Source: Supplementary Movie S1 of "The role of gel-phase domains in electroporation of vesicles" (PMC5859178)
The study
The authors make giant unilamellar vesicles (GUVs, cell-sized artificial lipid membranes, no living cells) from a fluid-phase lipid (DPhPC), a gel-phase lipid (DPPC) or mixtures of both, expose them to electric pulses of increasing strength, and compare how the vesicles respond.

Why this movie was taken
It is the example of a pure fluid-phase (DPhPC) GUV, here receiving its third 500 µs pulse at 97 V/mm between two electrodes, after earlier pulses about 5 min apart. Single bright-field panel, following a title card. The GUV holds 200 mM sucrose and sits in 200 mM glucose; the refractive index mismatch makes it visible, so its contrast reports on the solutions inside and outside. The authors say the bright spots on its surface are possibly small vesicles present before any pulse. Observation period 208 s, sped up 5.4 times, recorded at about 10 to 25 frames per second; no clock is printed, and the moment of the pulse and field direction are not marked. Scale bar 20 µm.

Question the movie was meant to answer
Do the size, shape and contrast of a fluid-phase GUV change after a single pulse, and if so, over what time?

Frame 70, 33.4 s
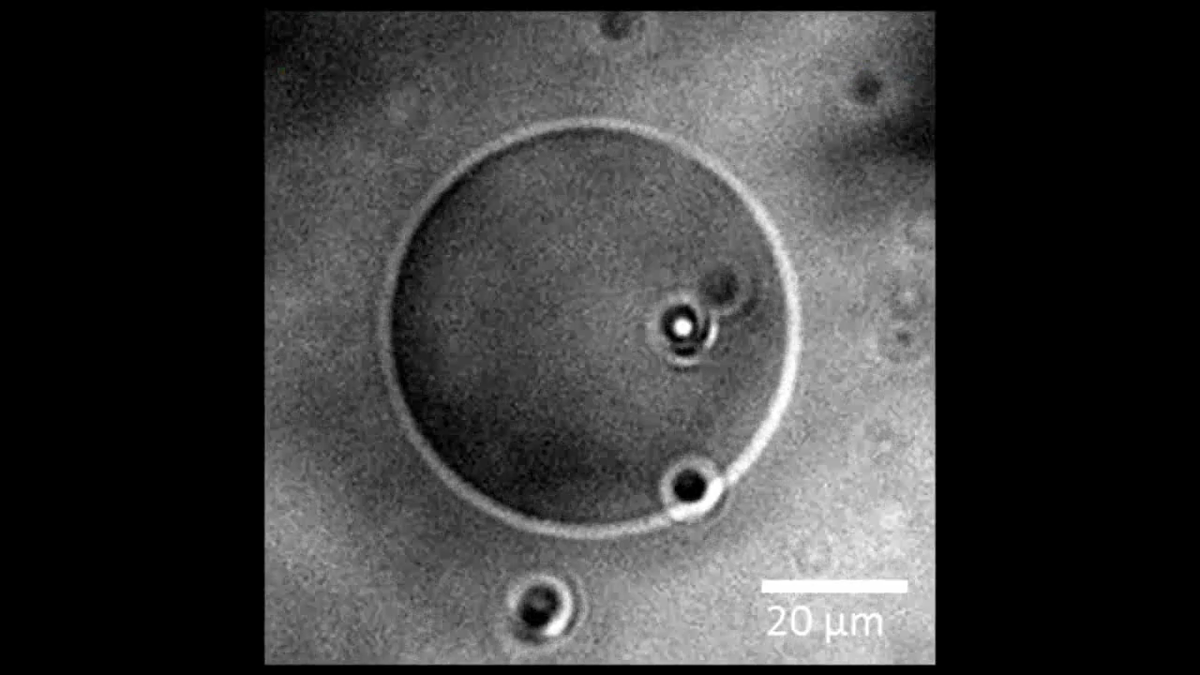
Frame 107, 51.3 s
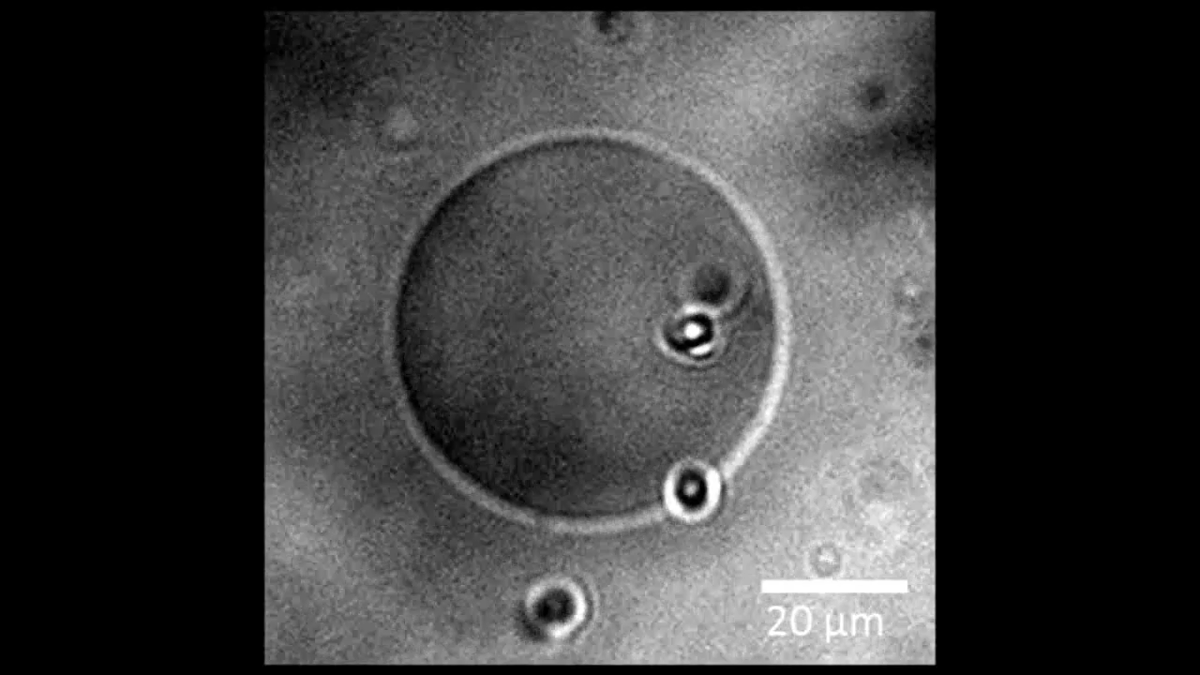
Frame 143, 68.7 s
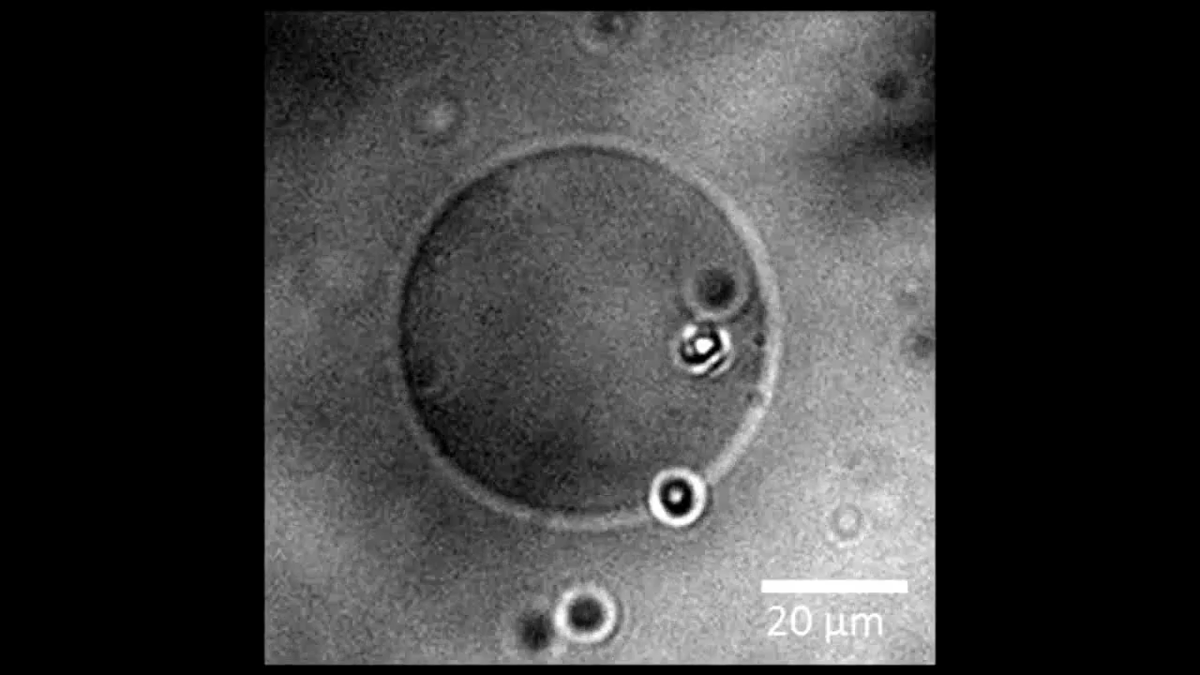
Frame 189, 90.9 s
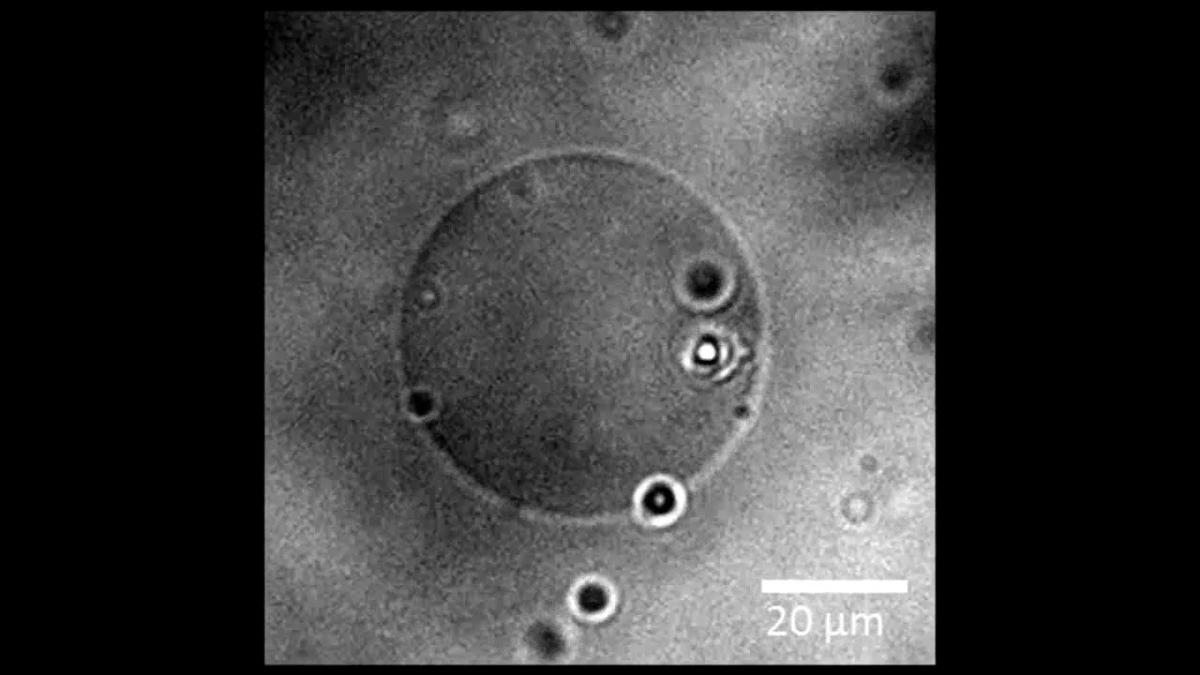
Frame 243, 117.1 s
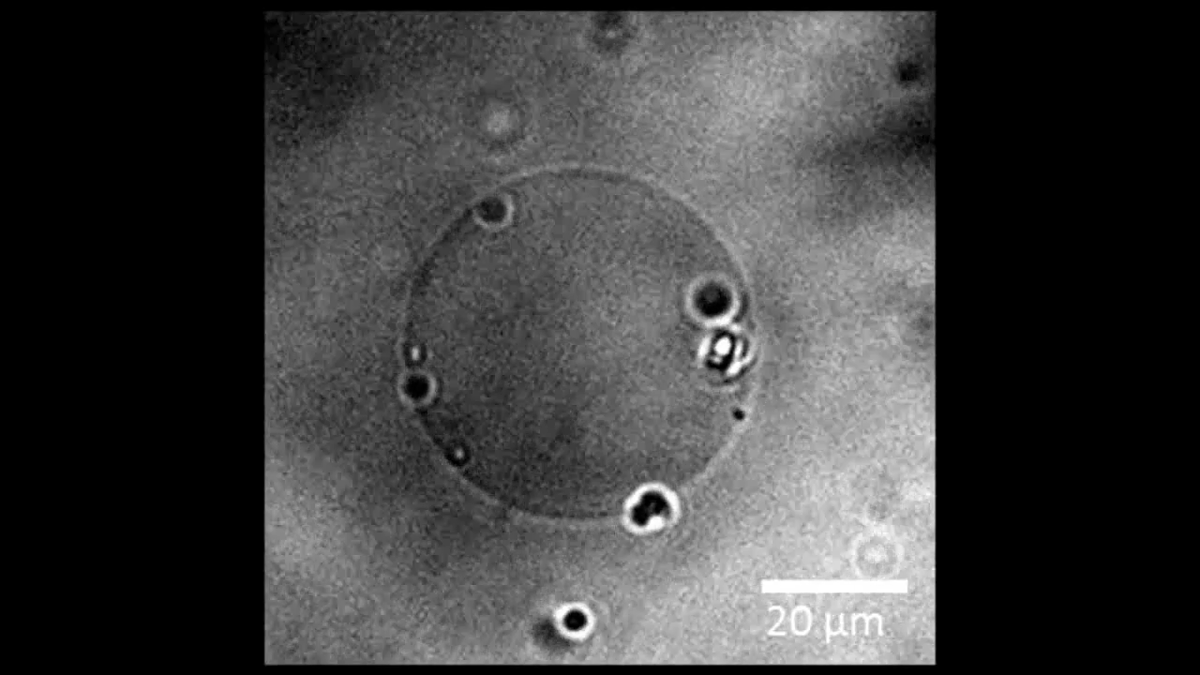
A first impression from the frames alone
About a third of the membrane area leaves without a visible destination, over minutes after a sub-millisecond pulse. The round vesicle goes from about 57 to 45.9 µm, a loss near 3,600 µm2 of membrane, yet only a few small bodies are seen. Losing about 30 µm2/s on average for 95 s requires a sustained lipid sink long after the field is off. Size-selective leakage of glucose in and sucrose out would favour swelling, so membrane removal or persistent tension seems to drive the solution out. What supplies that drive is not explained.

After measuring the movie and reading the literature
Pulsed lipid vesicle shrinks slowly, already reported
In the one vesicle filmed, an artificial lipid bubble stayed round but lost about a third of its outline-derived surface over a few minutes after one electric pulse while its contents exchanged with the bath; the source paper already reports this, shows it in a figure and proposes a cause.

Limits first. This is one vesicle and one pulse. No other movie of the paper shows a pure fluid vesicle, no long unpulsed control was filmed, and lipid, tension and pores were not measured. Cause and lipid destination are therefore untested here.

What is seen is solid (1 of 1 vesicle). The diameter is steady at 57.5 µm in the short window before the pulse. The inner edge steps down by about 1.5% in the frame where the pulse acts. The vesicle then declines to about 48.8 µm before the time gap and rests at 46.3 µm afterwards. If it is a sphere, 35% of its area and 48% of its volume are gone. The outline stays circular within about 1%. The first reader's 30 µm²/s is a fair average over 95 nominal seconds, but the rate falls and shrinkage stops; a single exponential does not fit fully.

A fading rim does not explain it. The same fit gives a constant radius in the gel vesicle of S2 while its rim signal fades more than five-fold, and in S4 it finds a fast 4% area drop and then no change.

I first thought shrinkage outlasted contrast loss. Uneven lighting had misled me: two uncorrected measures disagreed (35 and 91 s). Referencing each pixel to the end of the movie shows that the two run together, 78% of area loss and 69% of contrast loss being complete just before the gap. That claim is withdrawn.

The 'missing' destination is weaker than it sounds. The lost membrane is about 15 µm³ of lipid, a compact lump 3-3.6 µm wide or tens of thousands of tiny vesicles. Visible bodies do not grow by my focus-dependent count, but bright field could not settle the balance. Confocal images of other vesicles in the paper show attached tubules and small vesicles; the same fate here is inference.

The statement that the drive is unexplained is only partly right. The paper shows this vesicle in Fig. 2E, says such slow shrinkage always accompanies complete contrast loss, and proposes slow DPhPC resealing with outflow driven by post-pulse tension. Its supplement argues against evaporation and notes that the effect was not reported for other fluid lipids. 'Persistent tension' is thus the authors' own proposal, unmeasured by them; what would sustain it for minutes stays open. The nearest other paper opened, on charged vesicles, reports minutes-long leakiness after a pulse.

Verdict: observation confirmed, mechanism unproven, already in the source paper. What I add is a time course and a lipid-volume estimate.

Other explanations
1. Optical artefact of fading rim or focus, <5%. Against: S2 fades over five-fold with unchanged radius; loss here is 11 µm. For: edge measures differ by 1-3 µm.
2. Area hidden in 3D (flattened or spread on glass), 5%. Against: flattening at constant volume would widen the outline. No side view, so not excluded.
3. Hypertonic bath or evaporation as contributor, 10-15%. For: 3.5%/h measured, ~10 mOsm in 3 h; a leaky vesicle could respond differently. Against: no pre-pulse shrinkage, but over ~9 s only; authors saw it in freshly pulsed vesicles (data not shown).
4. Light damage, 5%. Against: onset locked to the pulse. The pre-pulse window is short, and no unpulsed long control was filmed; Fig. 2E shows similar size before and after pulse 2 (by eye).
5. Sugar asymmetry or spontaneous curvature storing membrane in tubes, 25% as part of the drive. For: shrinkage and contrast loss run in parallel and end by the same segment. Against: no tubes resolved here. Untested.

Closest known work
Nearest: PMC5859178 (opened), the source: same vesicle, same result, same tension proposal. Left over: only a time course and a lipid-volume estimate, no new phenomenon.
PMC8188222 (opened, passages): pulsed POPC/POPG vesicles stay leaky and lose contrast in 1-2 min; charged lipid, slow shrinkage not described in passages read.
PMC6544639 (opened, passages; same group): empty vesicles shrink more with stronger, repeated pulses; minutes-long leak only with actin.
PMC3705284 (opened, passages): melittin 'phased shrinkage' with small surface particles; different trigger.
Portet 2009, Biophys J 96:4109 (not opened; not found): cited by the source for shrinkage by vesicles and tubules.

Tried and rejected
Rejected: 'shrinkage outlasts contrast loss' (drafted; after shading correction contrast lags slightly behind area). First circle fit from a wrong centre. Clipped fits and failed late frames in a check, redone in a check, where card or fade frames (S2 264; S4 278-294) are ignored. Body count in a check picked up rim and shading fragments. Small rim bodies appearing after about frame 143 as newly shed lipid: not claimed, since the equator moves relative to focus as the vesicle shrinks.

